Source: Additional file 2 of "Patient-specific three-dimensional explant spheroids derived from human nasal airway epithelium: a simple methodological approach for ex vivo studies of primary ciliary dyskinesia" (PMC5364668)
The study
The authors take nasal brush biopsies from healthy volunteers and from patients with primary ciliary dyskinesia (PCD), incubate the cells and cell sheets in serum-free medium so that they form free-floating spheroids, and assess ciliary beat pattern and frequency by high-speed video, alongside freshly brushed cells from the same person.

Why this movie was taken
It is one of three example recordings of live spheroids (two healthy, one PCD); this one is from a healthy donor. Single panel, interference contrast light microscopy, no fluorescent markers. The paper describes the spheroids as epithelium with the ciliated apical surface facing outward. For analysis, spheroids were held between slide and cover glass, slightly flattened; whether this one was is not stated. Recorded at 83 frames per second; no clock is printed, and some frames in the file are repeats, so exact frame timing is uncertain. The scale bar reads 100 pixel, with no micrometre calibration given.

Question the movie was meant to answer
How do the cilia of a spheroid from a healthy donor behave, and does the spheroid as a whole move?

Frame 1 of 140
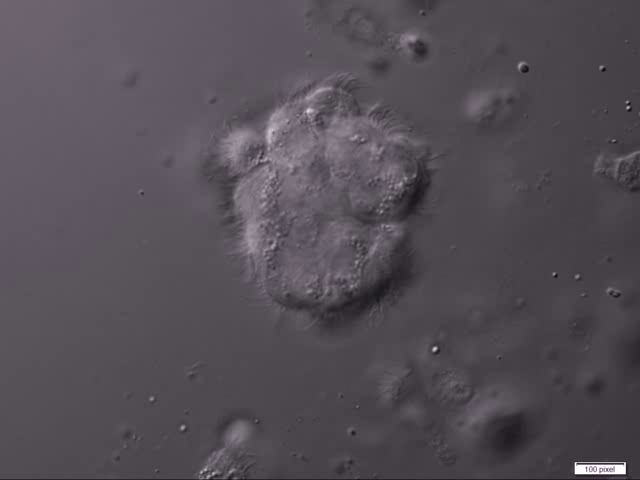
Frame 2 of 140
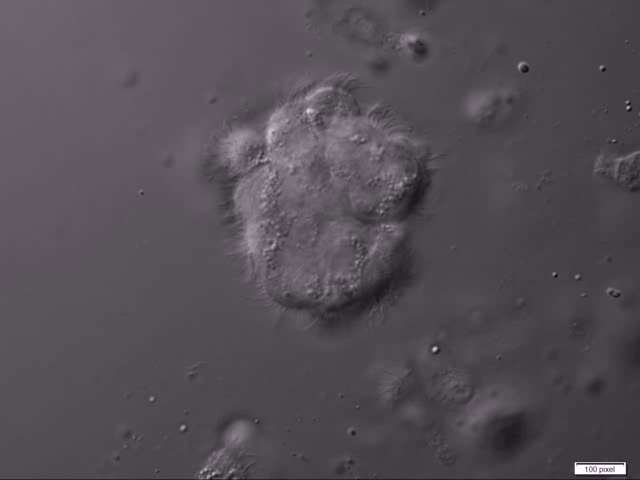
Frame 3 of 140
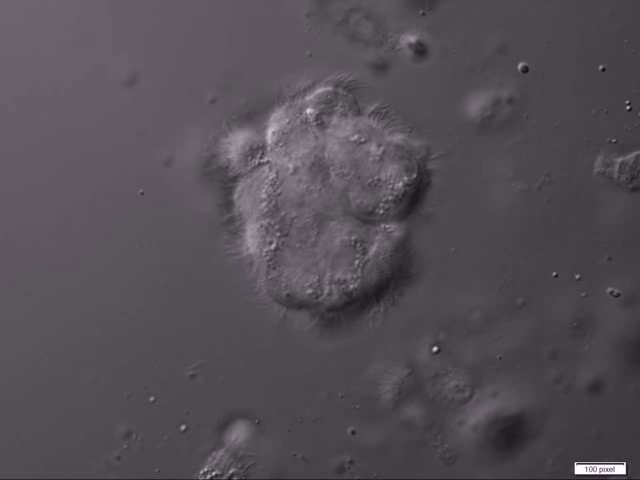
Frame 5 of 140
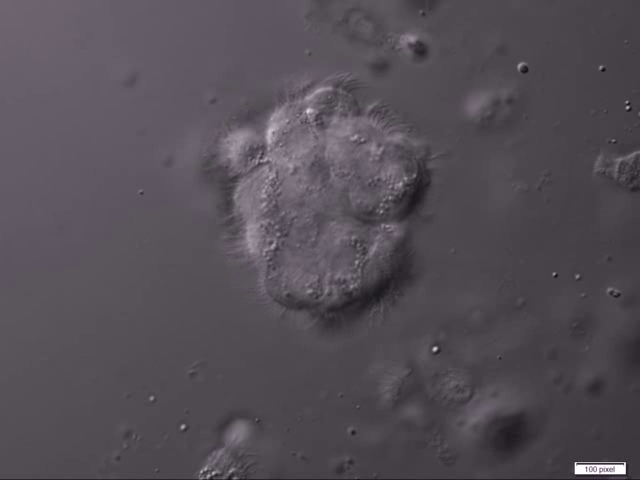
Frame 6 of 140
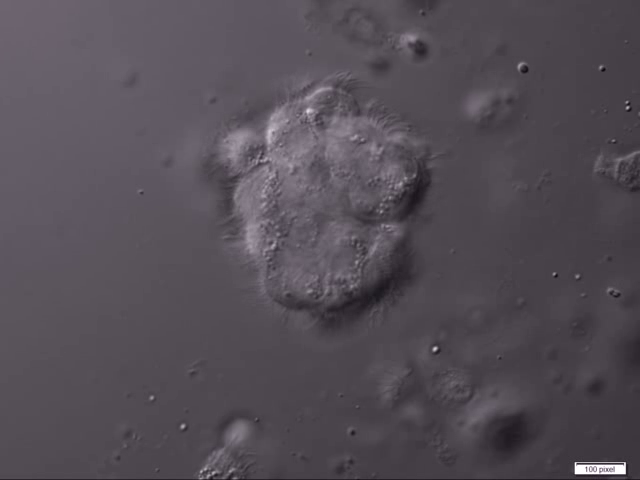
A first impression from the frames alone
A slow ciliary zone beside a zone beating about three times faster on one healthy flank. The kymograph shows a regular slow cycle of about 16 file frames near the side lobe, directly above a finer, quicker pattern that the notes put at about five frames. Healthy ciliated cells would be expected to differ less at such close range. The boundary could mark two weakly coupled cells with different calcium or cyclic nucleotide signalling, ATP supply, load or maturity. The ratio is close to, but not clearly, three to one, so partial locking is a speculative extra possibility. The file's repeated frames make absolute rates uncertain, but both zones share one time base, so the ratio survives uniform scaling. Aliasing alone would need a very fast true beat unless the original recording was heavily decimated.

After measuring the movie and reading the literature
Neighbouring cilia patches show threefold different beat rates
In one filmed cell ball from a healthy person's nose, one patch of cilia appears to beat about three times faster than a patch just above it, and nearby debris sways at the fast patch's rhythm while the slow patch does not, although dropped frames in the file leave the true rates unproven.

Two limits come first. The true interval between frames cannot be recovered from this file, and nothing marks cell borders or calcium. So absolute rates, cell identity and cause are untested, and everything here concerns one flank of one spheroid.

Within those limits the first reader was right that two rhythms sit side by side. The file repeats every third frame, including repeats hidden by compression refreshes. In the 94 unique frames left, the upper zone cycles every 10.7 and the lower every 3.4, a ratio of 3.15. Each rate is absent from the other clean zone. The border is less neat than I first wrote: between them lies a strip with several weak rates, so the clean zones are some 30-40 pixels apart, about 6-9 um (scale).

Debris gives the best independent check. At lower left, 16 of 17 trackable spots sway at the fast rate, against 4 of 81 elsewhere. They move nearly in step, weaken with distance from the fast zone, and their phase wander follows it in 6 of 6 traces. They show almost no half-rate motion, so the fast signal is not one beat counted twice; the still body excludes vibration. Fluid or mucus carrying the push is inferred. Against this, the debris amplitude hardly follows the fast zone, other source positions fit as well, and my earlier locking score is weak because control regions also score 0.62-0.84. A hidden second beater remains possible.

Rates vary around the rim: of 30 sectors, 16 have a clear peak, 10 slow, 4 near 0.3 and 2 near 0.48 per frame. At the stated 83 frames per second these last would be about 25 and 40 Hz, implausible beside the paper's 7-11.5 Hz unless harmonics. Dropped frames are therefore a real concern. Mild dropping keeps the ratio but makes the slow zone the odd one; heavy dropping could alias the ratio down to about 1.3. Slow particle spreading argues weakly against the latter. Partial 3:1 locking is unsupported, as the ratio later rises to about 3.7.

The paper reports one mean rate per person and no map; neither other movie shows a comparable step. Frequency patches are established in zebrafish, spread is mapped in human cultures, and stored healthy nasal samples become dyskinetic. This is a new case of known heterogeneity. Recording at several hundred frames per second with a membrane dye would settle both rate and border.

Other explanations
1. Stroboscopic aliasing of closer rates, about 0.25. At about 12 kept frames/s, fast could be 0.705 and slow 0.907 cycles per frame (8.5 and 10.9 Hz, ratio 1.3). For: the 0.48 and 0.295-0.312 peaks are implausibly fast at 83/s. Against: stated 83/s; particle spread of about 0.05-0.2 px2 per frame is already small for roughly 1 um particles, a weak clock because of mucus and sticking. Not excluded. The zones would still differ.
2. Two- to threefold decimation, about 0.35, compatible with the main reading: fast 8-12 Hz is ordinary, slow 2.6-4 Hz abnormal.
3. Double counting (true rate 0.1475) or cilia crossing in turn, about 0.05. For: 0.146 and 0.443 peaks. Against: 0.1475 dominates only 11.5% of strong pixels; debris lacks it.
4. A separate hidden beater drives both debris and the lower flank, about 0.1. For: weak amplitude tracking and non-unique source. Against: coherent ciliary sweeps in the fast zone.
5. Vibration, lamp or codec, below 0.03: body and scale bar still, 4 of 81 spots elsewhere; codec rhythm is 0.125 and multiples.
6. 3:1 locking, below 0.05: ratio 3.15, later 3.7.

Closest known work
Nearest: PMC9940908 (opened), zebrafish nose and brain. Same: heterogeneous rates organised in stable patches; a cell's cilia match their patch; local coherence only. Differs: in vivo fish; no threefold neighbouring step in the passages read.
PMC10394421 (opened): human airway culture frequency maps and spread per field. Same: pixel mapping. Differs: medians, no neighbour comparison.
PMC8305583 (opened): stored healthy nasal samples beat faster and become dyskinetic; readings under 7 Hz or too heterogeneous discarded. Differs: no map.
PMC5364668 (source, opened): person means only.
PMC4518617 (not opened; abstract opening only).
Left as new: one human nasal spheroid example with a large apparent ratio and debris swaying at the fast patch's rate only.

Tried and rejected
Rejected: codec and repeated frames as the source; vibration and flicker; double counting; 3:1 locking. Withdrawn: a sharp border with one rate on each side; R=0.99 as strong proof of locking (a check controls). Inconclusive: Brownian clock; repeat in other movies; locating the driver. Cannot be run: true frame interval, cell border, calcium. Searches for a human cell-to-cell frequency step found no direct match.

